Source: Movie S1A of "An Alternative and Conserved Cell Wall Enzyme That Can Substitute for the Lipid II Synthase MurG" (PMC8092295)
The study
The authors work with Kitasatospora viridifaciens, a filamentous, Gram-positive soil actinobacterium, and with an L-form (cell wall-deficient) line of it called alpha, obtained earlier by exposing the wild type to penicillin and lysozyme. They use this line to study genes for cell wall synthesis and polar growth.

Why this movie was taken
It is part of the basic description of alpha, before any gene is deleted. Live alpha cells are in liquid LPB medium, which contains high levels of sucrose as osmoprotectant, in a chambered slide at 30°C. Single panel, transmitted bright-field light in greyscale, 40× lens; there is no fluorescent marker. The methods give one image every 2 min; the printed clock runs from 0 to 920 min over 461 frames. Z-stacks were acquired; how the displayed plane was chosen is not stated. Scale bar 5 µm according to the movie caption (the legend of the figure with stills from this movie says 10 µm).

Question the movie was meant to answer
What happens over time to the shape, size and number of alpha cells in this medium?

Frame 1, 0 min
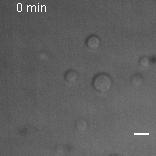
Alpha cells are bacteria living without their usual wall, so a plasma membrane alone has to hold the cytoplasm in. Walled *Kitasatospora* grows as branching hyphae: the polar growth machinery, organised by DivIVA in related actinobacteria, adds peptidoglycan at the tips, and the wall bears turgor and keeps the filament cylindrical. Without that wall, membrane tension tends to round the cell, and sucrose in LPB keeps the osmotic difference low enough to prevent bursting. In other L-forms, such as those of *Bacillus*, proliferation does not need the FtsZ division machinery; membrane made in excess of volume deforms the cell into blebs or tubes that pinch off. The movie asks whether alpha cells can enlarge, change shape and multiply in this way, or whether they rebuild a wall and return to filaments.

At the start, the cells are sparse, separate and nearly spherical, with no hyphae, as expected for wall-deficient cells. The cytoplasm shows only by its refractive contrast with the medium. The largest cell is about 6 µm across by the caption's scale and several neighbours are smaller; such uneven sizes would fit irregular division, though one frame cannot show it. Fainter cells probably lie out of focus, so their size and number are uncertain. No cell is visibly dividing yet.

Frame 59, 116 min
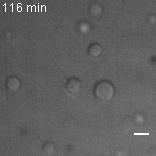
One cell has begun to deform, while its two steady neighbours stay spherical. The medium-sized cell beside the largest one was smooth at first, lost its even outline by about 38 min and turned lumpy and uneven inside. By 116 min its body looks rounder again, but the edge is rough, with small bumps. Without a rigid wall, membrane made faster than volume would leave slack that can fold or bud, so this may be the start of L-form proliferation. Membrane damage with partial leakage, or internal vesicles, could look similar; the cell has not faded or collapsed, which argues against full lysis. No daughter has clearly separated.

The largest cell is at most slightly wider, and the upper one is unchanged, so growth is slow or unsynchronised over two hours. Other cells come and go between time points, most likely drifting through the liquid and focal plane; their changing number is therefore not evidence of division. No hyphae have formed.

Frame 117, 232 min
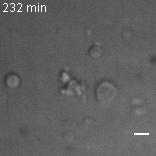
The deformed cell has lost its spherical form and become a cluster of connected lobes, as expected if excess membrane drives L-form proliferation. The change is quick: at 136 min it was still one lumpy body, by 154 min it had split into several lobes, and since then these have kept rearranging and spreading. The cluster now spans about 10 µm, against under 5 µm for the original cell. Many lobes need far more membrane per volume than a sphere does, so surface synthesis has probably outpaced volume growth. The lobes stay refractile and the cluster expands, which weakens the leakage explanation from earlier. Whether any lobe has sealed off as a separate daughter cannot be resolved.

The largest cell swells gradually from about 6 to nearly 7 µm, and its outline has just become less even; it may be starting to deform, though a focus shift could contribute. The other two steady cells remain round, so proliferation is unsynchronised. No hyphae have appeared.

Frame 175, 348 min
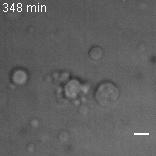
The deforming alpha cell now resolves into one large, rounded body ringed by small ones, which looks like uneven, budding-type proliferation. The lumpy centre gathers into a rounder body by 290 min, and gaps then open between it and many of the surrounding bodies. It is now about 5 µm across, at least as wide as the original cell, so growth has probably continued while it shed membrane-bound daughters of roughly 1–2 µm. Some may still be joined by tethers too thin to resolve, and their viability is unknown.

The largest cell shows a pale centre at 254–270 min and loses its round outline by 290 min. At 310–332 min only one refractile lobe at its upper left stands out, beside a faint body. Within the next 2 min an oblong ring with a bright crescent and a hollow centre fills the same place, and it is round, granular and 7–8 µm wide by 342–348 min. A large internal, medium-filled vesicle that pushed the cytoplasm aside and then opened would fit, and so would sudden vertical movement; the neighbours stay sharp, so the whole field did not shift. The left-hand cell has drifted and probably enlarged slightly; the upper one stays spherical. No hyphae have formed.

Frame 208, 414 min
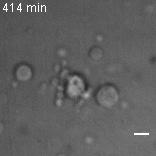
The budding alpha cell now seems to be folding membrane inward as well as outward. From about 380 min a round spot, 1-2 µm wide and of low refractive contrast, sits inside the mother cell and persists, while the body lengthens to about 7 µm. It is probably a vesicle enclosing medium, since excess membrane can invaginate; wall-deficient *Kitasatospora* cells are known from other work to form such vesicles. A gap between overlapping lobes could look the same.

The small bodies stay near the mother, partly in strings, and one bright body keeps close to its side as both shift. That suggests lingering tethers or adhesion, so calling them shed daughters earlier was too firm. None clearly enlarges.

The largest cell turns patchy again at 370–380 min and is smooth and about 7 µm wide by 392 min. This repeat favours reversible deformation without division, although vertical movement remains possible. The left and upper cells stay spherical, and no hyphae form.

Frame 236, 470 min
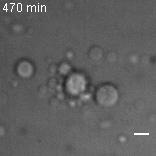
The budding alpha cell has smoothed back into a nearly round body about 6.5-7 µm across, so its fluid membrane can still relax after deforming. Its internal spot does not persist: by 432 min it gives way to a slit, by 442-452 min an oblique cleft crosses the body, and by 460 min this has largely gone, leaving a patchy interior. That weakens the earlier reading of a closed vesicle and favours a transient fold or a gap between lobes, though a vesicle could have opened or left the focal plane.

One small body at the mother's upper left widens from about 2 to 3.5 µm, looks two-lobed around 452 min and is rounder by 460 min. It may be a growing daughter, the first here to enlarge clearly, but fusion of two bodies or a rise into focus would look similar. The other small bodies remain clustered, some fading.

The three spherical neighbours barely change in size, and no hyphae form.

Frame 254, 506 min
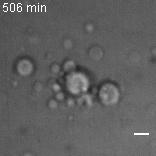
The budding alpha cell keeps enlarging and refolding, and one of its small offspring bodies now deforms too. The mother widens from about 6.5 to 7 µm; from about 480 min a slit opens at its lower right edge, and by 500-506 min a small bright bump sits there, probably a new fold or bud. Just below, a compact bright body spreads from 488 min and becomes an arch of two arms about 4 µm across by 506 min. If it is a daughter, it has enough excess membrane to remodel on its own, though two bodies moving apart would look similar.

The upper-left body elongates and re-rounds but does not widen further, so its growth remains unproven. Bodies on the lower left look rounder and more distinct, which could be growth or focus.

The largest cell becomes grainier inside, but its outline stays close to round at 6.6-6.9 µm mean width. Its membrane is therefore not clearly deforming; small internal vesicles or uneven cytoplasm could give the texture. The left cell stays spherical. So does the upper one, although its contrast with the medium has been falling since about 440 min, by a slow focus change or loss of cytoplasm. No hyphae have formed.

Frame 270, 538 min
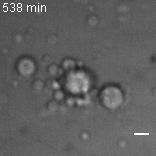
The budding alpha cell is still folding its surface, and the cleft along its right side has extended. The slit at the lower right lengthens from about 506-512 min into a curved dark line that sets off a beaded rim, and by 538 min the top and right edges are lobed. The mother widens only slightly, so surface probably still outpaces volume; no lobe has clearly detached.

The arch below the mother remodels faster: its right arm looks beaded by 512-516 min, and by 528-538 min the arch has become an angled row of joined small bodies. Excess membrane in a narrow tube can break into beads like this, although rearranging neighbours would look similar. A small body at the mother's top comes and goes: it is present at 506-508 min, absent or faint at 510-512 min, farther out at 516 min and back by 522 min. That fits a loosely tethered or drifting body better than a new bud.

The upper cell vanishes within one 2-min interval, between 506 and 508 min, while its neighbours stay sharp. A slow focus drift would not act this fast. It may have lysed, or come loose and floated off; no residue is visible, so the movie does not decide. The largest cell stays nearly round with a patchy interior, and the left cell is unchanged. No hyphae have formed.

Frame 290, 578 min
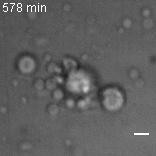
Several of the small bodies around the budding alpha cell are now remodelling, which suggests that excess membrane is shared by the presumed offspring as well as the mother. The upper-left body stretches by 552-558 min, then from 564 min develops a pale centre, and by 578 min it is a ring or bent arch about 4.5 µm across. A curled tube, a cup-shaped fold or an enclosed vesicle would all fit. On the mother's left, the compact bright body spreads at 552 min and stays irregular, with a rounder body beside it by 578 min; budding or a drifting neighbour could explain that.

The mother widens slightly at most. Its right-hand cleft shortens to a slit beside a bright bump, so this fold too is partly reversible. The angled row below shortens to two touching bodies, with no clear pinching-off seen.

The largest cell stays round until about 572 min, then shows a notch and a beaded rim, probably the start of a third deformation. The left cell remains spherical, and no hyphae form.

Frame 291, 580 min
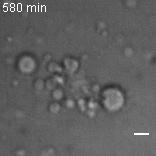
The budding alpha cell has most likely lysed: within one 2-min interval its refractile body, about 7-8 µm wide, is replaced by a faint, patchy residue. Loss of cytoplasm through a ruptured membrane would remove the refractive contrast this abruptly, leaving membrane remnants. The neighbours keep their position and sharpness, so a general focus shift is unlikely, although this cell alone could have moved out of the plane. Without a wall, a local membrane failure cannot be contained, even in sucrose. What triggered it is not visible; some of the recent roughness may have been damage rather than only excess membrane.

Most of the small bodies around it remain refractile, so the presumed offspring had probably sealed off from its cytoplasm, which earlier frames could not settle. More bodies now show below and to the right; they could be released lobes or fragments, or bodies previously hidden or displaced. The largest cell keeps its notch, and the left cell stays spherical.

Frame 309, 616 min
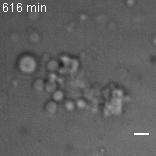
The largest alpha cell now undergoes its most extensive deformation so far, much like the one that began proliferation in its neighbour. Its notch deepens to a C-shaped outline by 592 min, the interior turns patchy by 598-604 min, and by 610-616 min it is a ragged cluster of lobes about 9 µm long. Surplus membrane folding inward and outward would explain this. The bright lobes remain refractile, so wholesale lysis is unlikely, but fainter ones at the upper left could be leaking or out of focus. No daughter has clearly separated.

The ruptured mother stays a faint residue for 36 min, supporting lysis over a focus shift. Several small bodies to its right fade by 604-616 min, so some were probably fragments or fragile lobes rather than viable offspring. Others remain refractile, and the pair below settles into one rounded body, by relaxation or fusion.

The ring-shaped upper body opens on its left into an arch, favouring a curved tube or cup over a closed vesicle. The left cell stays spherical, and no hyphae form.

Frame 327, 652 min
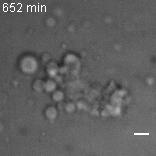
The largest alpha cell stays deformed instead of re-rounding as in its earlier episodes, so it has probably entered proliferation like its neighbour before it. Its lobed body spreads gradually from about 9 to 11 µm: lobes extend along its lower left from 640 min, and a thin, pointed fold persists at its upper left. The main lobes remain refractile, so they still hold cytoplasm, but no daughter is clearly free, and the lysed neighbour shows this state can also end in rupture.

The presumed offspring outlive that mother, whose residue is unchanged after 72 min. Several are now smooth spheres of about 3-4 µm; the two on the left look brighter and sharper, which could be growth or focus. The lowest one on the left becomes egg-shaped by 640-642 min and carries a small tip at 646-652 min, so excess membrane may be starting to deform it too. At 622-626 min a small bright body between the two upper-left bodies shifts about 1 µm and joins the upper one, by adhesion, fusion or overlap. The upper arch smooths and gathers into a rounded cap with a fainter curved arm, as membrane tension might produce. One body below stretches toward the lower right from 622 min, perhaps starting to deform.

The left cell stays spherical, and no hyphae form.

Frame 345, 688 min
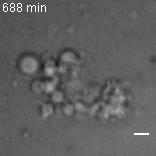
The presumed offspring are now deforming in earnest, so at least one of them probably still makes membrane faster than volume. The lowest one on the left, nearly round again at 658 min after its brief tip, turns squarish and uneven by 664-670 min, bulges downward by 676 min and is angular and lobed by 688 min, with no separated bud. It stays refractile, which argues against lysis, though early membrane damage could look similar. Above it, the brighter body of the left-hand pair gains a short arm toward its upper neighbour, by outgrowth or contact with the small body already there.

The largest cell's lobes break into smaller, beaded ones, and bumps about 1 µm wide project from its lower edge from 670 min. This favours continued budding, but none is clearly free. The upper cap broadens to about 5 µm while its arm fades into grains, perhaps because cytoplasm drains into the cap, or because the arm leaks or leaves focus.

The left cell, about 5.3 µm wide, stays spherical and no longer grows measurably; the lysed residue persists, and no hyphae form.

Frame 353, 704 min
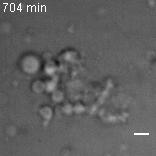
The largest alpha cell has most likely lysed, like its neighbour at 580 min. It stays a dense, lobed cluster through 702 min, and by 704 min its main body is a faint residue about 6 µm wide, while nearby cells stay sharp. Loss of cytoplasm through a ruptured membrane would explain this speed. A refractile beaded strand about 12 µm long remains along its left side, and a row of lobes below it. These had probably sealed off before the rupture or resealed during it; whether they hold together is not yet visible. The strand appears within 2 min, much too fast for hyphal tip growth; it is more likely a pre-existing tube or row of lobes exposed and straightened by the collapse.

The lowest left body pushes out a narrow tail from 690 min, about 3 µm long by 694-696 min, while rounding up itself. At 698 min a separate bead lies beyond the tip, about 6 µm from the body, and it is gone 2 min later: it may have pinched off and drifted away, or been a passing particle. The tail is about 2 µm long by 704 min and ends in a bead, which would fit tubulation of excess membrane. The left cell remains spherical.

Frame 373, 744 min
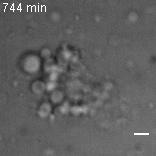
The lysed largest alpha cell is losing most of what it left behind. The lower row of lobes fades by 710-718 min. The strand persists through about 724 min, then its upper part fades and breaks into faint bodies by 744 min. Slow leakage from fragile tubes would explain this, although parts could be leaving focus. The bead at the strand's base behaves differently: it stays refractile, and a thin bridge links it by 722-726 min to the neighbouring row of small bodies. From 730 min the linked pieces draw together, although the base bead itself dims by 738-744 min. Membrane tension pulling a beaded tube back into one body would do this, so part of its cytoplasm may have been kept.

Deformation is meanwhile spreading among the earlier presumed offspring, consistent with continued membrane excess. The upper-left body flattens from about 724 min and meets a column of beads rising from the body below, by tubulation or contact. The upper cap becomes angular, with a thin projection by 738 min, then lumpy. The lowest left body elongates and gains a pale-rimmed, ring-like form, probably an infolding or vesicle; a bead about 1.5 µm wide beside it may come from its former tail, but detachment is unproven.

Two neighbouring spheres reach about 4 µm, perhaps slightly enlarged. The left cell stays spherical, and no hyphae form.

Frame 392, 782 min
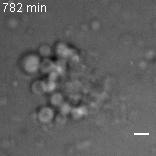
The presumed offspring keep remodelling, and one of them relaxes and probably grows. The lowest left body is elongated and ring-like at 744 min, but has rounded to a sphere about 5 µm wide by 782 min, still with a patchy centre. Its shape change is therefore largely reversible, and volume may have caught up with surface. The bead beside it lies slightly farther out at 750-760 min and is lost from view at 764 min, but one or two fainter beads sit there again from 766 to 782 min. It may thus have dimmed or fragmented while still tethered; clean detachment is not shown. A faint round body lies on the cell's other side from about 762 min and could have risen into focus.

The linked row of beads to the right, reached earlier by the base of the lysed strand, shortens into one compact, highly refractile body by 782 min, as expected if membrane tension rounds up a beaded tube.

The upper cap loses its thin projection by 756 min and becomes an oblique, lobed body, so it has not relaxed fully. The lower bead of the column widens toward the left-hand sphere until they touch, without clear fusion. The small upper-left sphere widens to about 3.5 µm, by growth or a focus change.

The lysed strand keeps fading. The left cell stays round, and no hyphae form.

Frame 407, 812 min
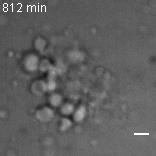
The lobed upper cap has probably ruptured, one more sudden loss in this cluster. It stays dense and multi-lobed through 810 min, but by 812 min a blurred patch about 5-6 µm wide remains, and the adjacent bright bead of the column fades too. The left cell stays sharp, so the whole field did not shift. The patch still has some contrast, so partial leakage or movement out of focus remains possible. The small upper-left sphere jumps a little over 2 µm outward in the same interval and becomes teardrop-shaped, with its narrow end toward the cluster, as if pushed by the collapse while still tethered.

The lowest left body turns angular by 802 min and is an oval about 6 µm long by 808 min, so its relaxation was only temporary and surface excess has probably returned. Beside it, the formerly faint body sharpens by 802 min, probably rising into focus rather than newly born, then becomes pear-shaped. The lobed body to its right compacts into an oval, and gaps now separate these bodies, which fits independent offspring. No hyphae form.

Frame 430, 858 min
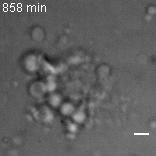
The lowest left body has entered its most extensive deformation so far, so the presumed offspring appear able to repeat their mother's cycle. Its oval turns angular by 828 min, pushes an arm outward by 836 min, then folds into curved lobes; by 858 min it is a patchy ring with small bodies beside it, about 8 µm across. Excess membrane would explain this gradual sequence, though early leakage is possible and no bud is clearly free.

The small sphere pushed out at the cap's collapse keeps moving away. It thins to a faint ring at about 820-840 min, then sharpens again as a round cell of nearly 4 µm with a clear gap to the cluster. The recovery argues for a focus change rather than lysis, and it looks like a fully separate offspring cell.

Nearby, the right-hand oval narrows at its upper end, leaving a rounded body with a thin tail, while the pear-shaped one compacts beside a smaller body, perhaps by tubulation and budding. The body between them relaxes into a sphere.

The ruptured cap stays a faint band, supporting lysis. At the cluster's right, a faint sphere widens from about 2.5 to 3.5 µm, by growth, osmotic swelling or focus.

The left cell gains an uneven edge from about 838-842 min, possibly its first deformation, although the adjoining small body, now drawn into a bright oblique strand, may overlap it. No hyphae form.

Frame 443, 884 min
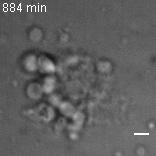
Several presumed offspring are now remodelling at once, which fits continued membrane excess across the cluster. The lowest left body compacts into an oval with small beads beside it by 872 min, then reopens; by 884 min it is a ring about 6 µm wide with a dark, uneven centre and a tapering tail of about 4 µm. Infolding plus tubulation would explain this, though partial leakage is increasingly plausible.

To its right, the sphere that had just relaxed stretches to about 6 µm until it touches its neighbour, which extends downward into a lobed body. Between them a faint ring about 3 µm wide appears from 872 min, perhaps a vesicle or leaky bud.

Other membranes relax: the column's two beads smooth into one oval, without proof of fusion, and the bright strand broadens into an oval beside the left cell. That cell's uneven edge was probably overlap rather than its first deformation. The right-hand sphere sharpens, and at 882-884 min its smooth outline, under 4 µm wide until then, turns squarish and uneven, probably the start of its own deformation. The separate small sphere stays round at about 4 µm, clear of the cluster. No hyphae form.

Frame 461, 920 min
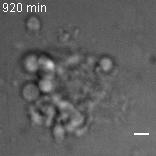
The presumed offspring are still folding and budding as the movie ends. The lowest left body draws in its tail by 896 min, and its ring opens into shifting lobes, then a two-armed arch about 8 µm across. This favours an open fold over a closed vesicle, and its remaining contrast argues against full lysis. To its right, a row of beads lies beneath the lobed body at 902-914 min, and by 920 min the two neighbours look like one curved band, by fusion or overlap. The faint ring becomes a refractile, rounded body by 908 min, so my leaky-bud reading is less likely; it may be a daughter, or have risen into focus.

The right-hand sphere gives the clearest budding-like sequence: it stretches to about 5 µm at 888 min, carries a pointed side lobe at 890-898 min, and by 906-920 min is a compact body of about 3.7 µm with a separate-looking bead roughly 1 µm wide at that side. A thin tether could remain.

The column's two beads become one sphere about 4.5 µm wide by 902 min, probably by fusion or relaxation of a dumbbell-shaped cell. The free small sphere ends well apart from the cluster.

Over 920 min, a few spherical alpha cells give way to a crowded, irregular cluster, alongside probable lyses and without hyphae. This fits unsynchronised, wall-independent proliferation, although drift and overlap prevent an exact count.

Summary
Alpha cells lack the wall that would hold a hypha's shape, so membrane tension rounds them, while sucrose limits osmotic stress. If membrane is made faster than volume grows, the excess surface probably folds into lobes, tubes and buds, as described for other wall-deficient lines of this species (PMC6279842); the movie shows the shapes, not membrane synthesis itself.

Cells start sparse and spherical (0 min). One roughens from about 38 min, becomes lobed by about 154 min and is a rounded mother ringed by small bodies at 348 min. It re-rounds by 470 min, folds again and probably lyses at 578–580 min. Several small bodies stay refractile, so these had probably sealed off; some already remodel from 506 min, others enlarge to about 3–4 µm and deform from about 640 min. The upper cell vanishes at 506–508 min, by lysis or by floating off. The largest cell twice loses its shape and re-rounds, becomes lobed by 616 min and probably lyses at 702–704 min, leaving remnants that mostly fade by 744 min. A presumed offspring body probably ruptures at 810–812 min. Folding and budding continue at 920 min.

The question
The movie answers it partly. Shape is clearest: spheres become lobed, beaded, ring-like or arched, sometimes reversibly, without hyphae (0, 232, 470, 616, 920 min). Size changes both ways: the largest cell swells from about 6 to 7 µm, the left cell widens from about 4.2 to 5.2 µm between 288 and 552 min, the first mother yields bodies of 1–2 µm, and some presumed offspring reach 3–5 µm. These values use the caption's 5 µm bar and would double with 10 µm; spheres of about 4–6.5 µm in the companion movie of alpha on solid medium favour the caption. Number probably rises, from a few separate cells to a crowded cluster (348, 744, 920 min), despite lyses. At least one small sphere moves clear of the cluster after 812 min, and another body sheds or nearly sheds a bead by 906–920 min. Drift, overlap, unresolved tethers and membrane debris prevent a reliable count or proof that every body is viable.

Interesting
1. Both large cells probably lyse after extensive deformation, within one 2-min interval each. Folding may strain the membrane, or damage may cause the deformation. I am fairly sure of lysis, not of its cause. Cytoplasmic GFP with propidium iodide and faster 3D imaging would show whether leakage precedes or follows lobing.

2. Deformation can reverse: the largest cell re-rounds by 342–348 and again by 392 min, and the lowest left body by 782 min. The first recovery starts abruptly, at 332–334 min, through a hollow ring. Folds may reinsert, or an internal vesicle may open; alpha cells do form such vesicles by invagination (PMC9500057). I am moderately sure, because vertical movement could contribute. A membrane dye with a cytoplasmic marker in 3D, with and without cerulenin to limit fatty acid synthesis, would test this.

3. The left cell stays nearly spherical while its neighbours remodel, yet it grows: its width gain at 288–552 min would nearly double a sphere's volume, and it changes little afterwards. Growth alone is therefore not enough for budding; this cell may keep volume in step with surface, then slow down. I am fairly sure of the growth, less of its cause; late overlap obscures its edge. Tracking isolated cells in microwells with membrane, viability and DNA markers would show whether surface supply differs between cells and which offspring inherit a chromosome.

